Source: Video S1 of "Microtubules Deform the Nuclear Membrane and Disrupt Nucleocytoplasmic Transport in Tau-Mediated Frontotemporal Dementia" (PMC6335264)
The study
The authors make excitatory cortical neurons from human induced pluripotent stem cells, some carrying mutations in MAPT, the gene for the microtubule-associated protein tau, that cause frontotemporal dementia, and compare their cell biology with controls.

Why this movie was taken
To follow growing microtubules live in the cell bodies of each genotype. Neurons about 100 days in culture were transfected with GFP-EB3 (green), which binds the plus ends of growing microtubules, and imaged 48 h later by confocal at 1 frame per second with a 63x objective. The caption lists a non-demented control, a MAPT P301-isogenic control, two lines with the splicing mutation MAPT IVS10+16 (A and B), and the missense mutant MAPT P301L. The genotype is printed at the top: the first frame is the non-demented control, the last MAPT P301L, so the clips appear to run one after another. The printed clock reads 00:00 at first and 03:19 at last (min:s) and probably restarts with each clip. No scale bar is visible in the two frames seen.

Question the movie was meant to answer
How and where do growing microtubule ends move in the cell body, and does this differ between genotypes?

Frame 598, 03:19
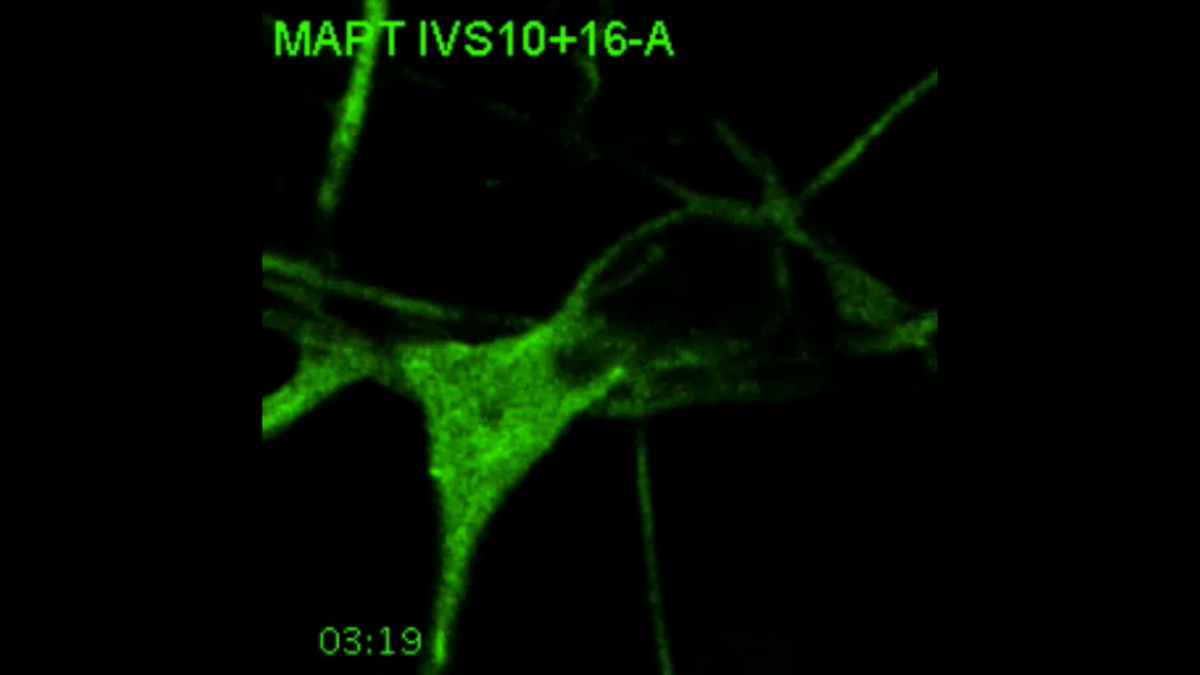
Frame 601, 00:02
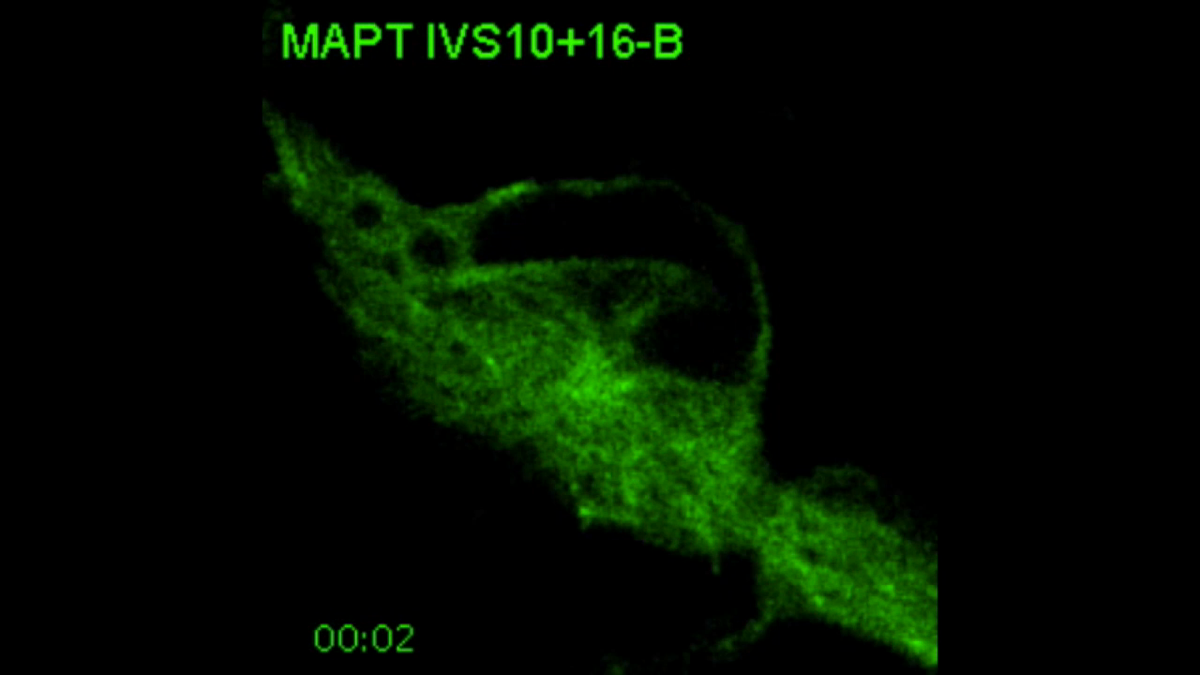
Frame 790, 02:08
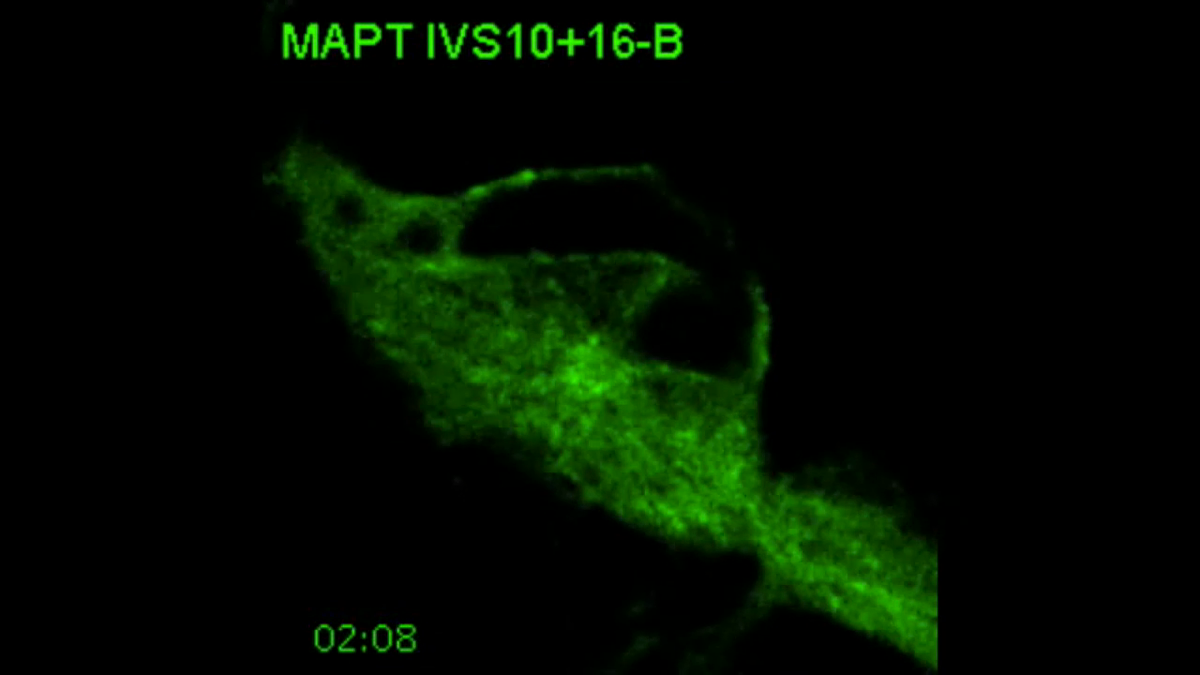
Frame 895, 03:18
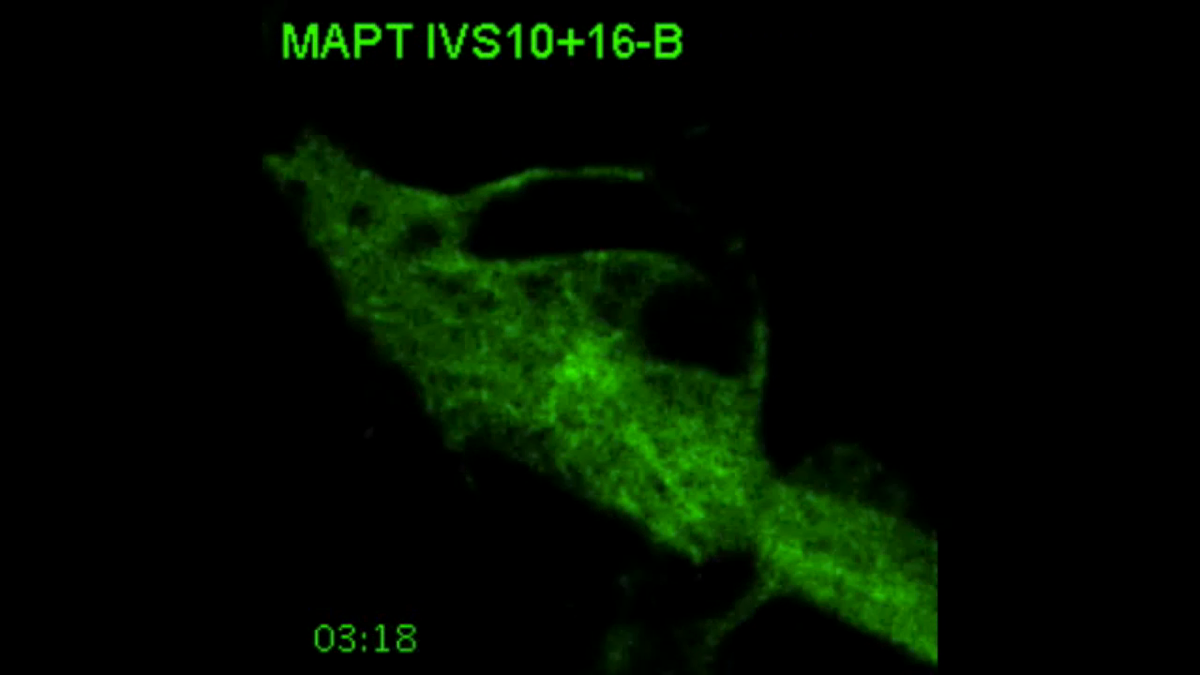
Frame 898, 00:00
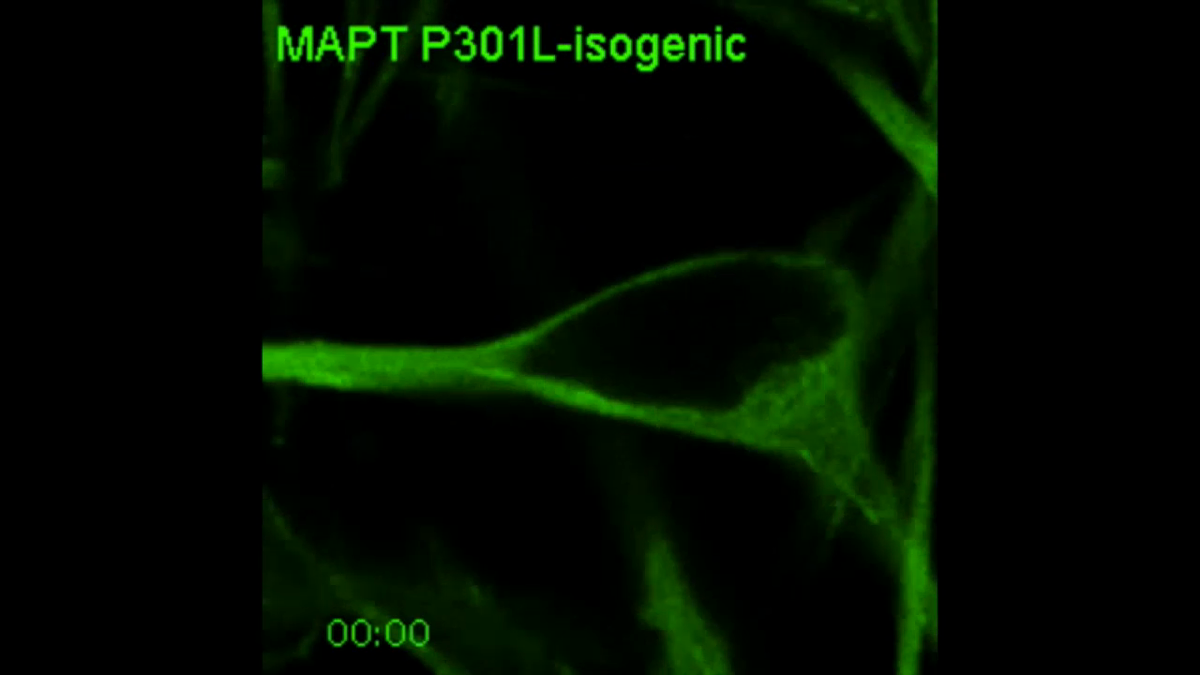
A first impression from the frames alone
Growing ends run in opposite directions along the two borders of the nuclear tongue, as if microtubules round its tip. In the frames, GFP-EB3 ends run from the hub side to the hooked tip along the smaller-lobe border (about 00:40-01:10 and 01:32-01:50), while many along the long-lobe border run away from the tip. Near 01:54 bright ends lie on both borders close to the tip. The simplest unexpected reading is that some microtubules grow up one wall, bend around the blind end and return along the other. The fold would then be a curved guide holding bent microtubules, whose elastic recoil could keep it open without head-on pushing. Two independent arrays of opposite polarity would look the same, and no single end was followed around the tip.

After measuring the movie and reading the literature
Growing microtubule ends may round a nuclear fold
In one dementia-mutation neuron, growing microtubule ends climb one wall of a cytoplasmic tongue pushed into the nucleus; at most one of roughly four to nine could be followed round the tip and back along the other wall, no more often than chance linking would give.

Rounding of the fold's tip did not pass the chance tests. Automatic linking at 18 settings found 4-9 ends arriving at the tip along the small-lobe wall, and usually one continued along the long-lobe wall. Time-shifted data give as many by chance, with P mostly 0.14-0.45 and up to 1.00. Kymograph streaks (P=0.09-0.16) and timing (P=0.16) agree; the streak test is weak, since its positive control also reached only P=0.14. Three-dimensional imaging with lattice and envelope markers would decide and cannot be done here.

What is seen is ordinary but real. In this one IVS10+16-B neuron a tongue of cytoplasm lies between two nuclear lobes with a bright hub at its base. The region does not drift. Growing ends climb repeatedly from the hub to the tip along the small-lobe wall. Far from the tip, ends on the long wall run away from it, many starting where hub strands meet that wall. Beside the tip the direction is mixed: by eye three comets run toward it and three away, the former mostly early and the latter after about 108 s. The reported opposite traffic is therefore only partly right, and a radial array meeting two walls explains most of it.

The best turning candidate is one spot linked by hand from 110 to 140 s, with net speeds of 4.8, 1.5 and 4.2 px/s before, at and after the tip and a turn of about 128 degrees. Automatic linking recovers a turn in this window in 14 of 18 settings, most often only from 118 to 134 s, and assigns the earlier spots to a second comet that stops near the tip. No setting gave a turn in the reverse direction. One microtubule stopping as another starts fits equally well. The estimated projected radius of 0.3-0.5 um is tighter than the average bend at which microtubules break, though depth could relax it.

The paper plots tracks of this same cell on both borders, meeting at the tip, without direction, and proposes pushing. Turning of growing tips is known elsewhere. What would be new is the direction map and, if real, the single turn. No comparable tongue was available in the other movie.

Verdict: opposite traffic partly confirmed in one cell; a real turn about 30% likely; bent microtubules holding the fold open untested.

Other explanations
1. Hand-over or mis-linking at the tip: one end stops and another starts. For: P not significant in any test, slowing and blurring at the tip, a second comet arriving at 128 s and stopping. Against: similar speeds, no empty frame. About 55%.
2. Ends crossing the focal plane, the borders being sheets at different heights. For: single plane; folds look sheet-like in the paper's STED views. Against: the spot stays visible round the tip. About 15%; cannot be separated from rival 1.
3. Image artefact. Against: drift <0.5 px, even frame differences, reverse-direction turns 0 in 18 settings and P=0.73-0.87. Very unlikely for the comets themselves.
4. Two fixed arrays of opposite polarity on the two walls. Against: 3 comets toward and 3 away beside the tip on the long wall. Rejected as stated.

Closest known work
Nearest: PMC6335264 (opened), the same cell with growth tracks on both borders and at the tip. Left as new: travel directions along the two walls, and one unproven turn at the tip.
PMC13426208 (passages opened): GFP-EB3 in the same MAPT lines, track duration and NAT10 inhibition; the passages read do not mention turning in folds.
PMC4790857 (passages opened): growing tips turn in LLC-PK1 cells when motors bend microtubules at pinning points; same kind of turning tip, no nuclear fold.
PMC9719553 (passages opened): curvature and breaking; bears on plausibility.
Search abstracts only: PMC6351838 and PMC9901542 (tau and nuclear invagination), PMC8019731 (microtubules and dynein in neutrophil nuclear lobes).
Eight searches found no report of EB ends rounding the blind end of a nuclear invagination.

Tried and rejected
A first kymograph folded the tip onto itself and gave mirror-image V shapes; the path was redrawn. Missing frames could not be recovered. Through-tip streak tests did not reach 5%, nor did the timing test. Automatic linking was added after the first draft: it weakened the claim, with other settings giving turns at 0-48, 2-46 or 58-86 s instead or as well, and one giving none. The bright second candidate was dropped for its jump. The visible tip end stayed mostly at x~690-710; the value 739 at 36 s is probably background and no link to turning was tested. My earlier wording that one spot was followed in 16 consecutive frames rested on hand linking and is narrowed here.

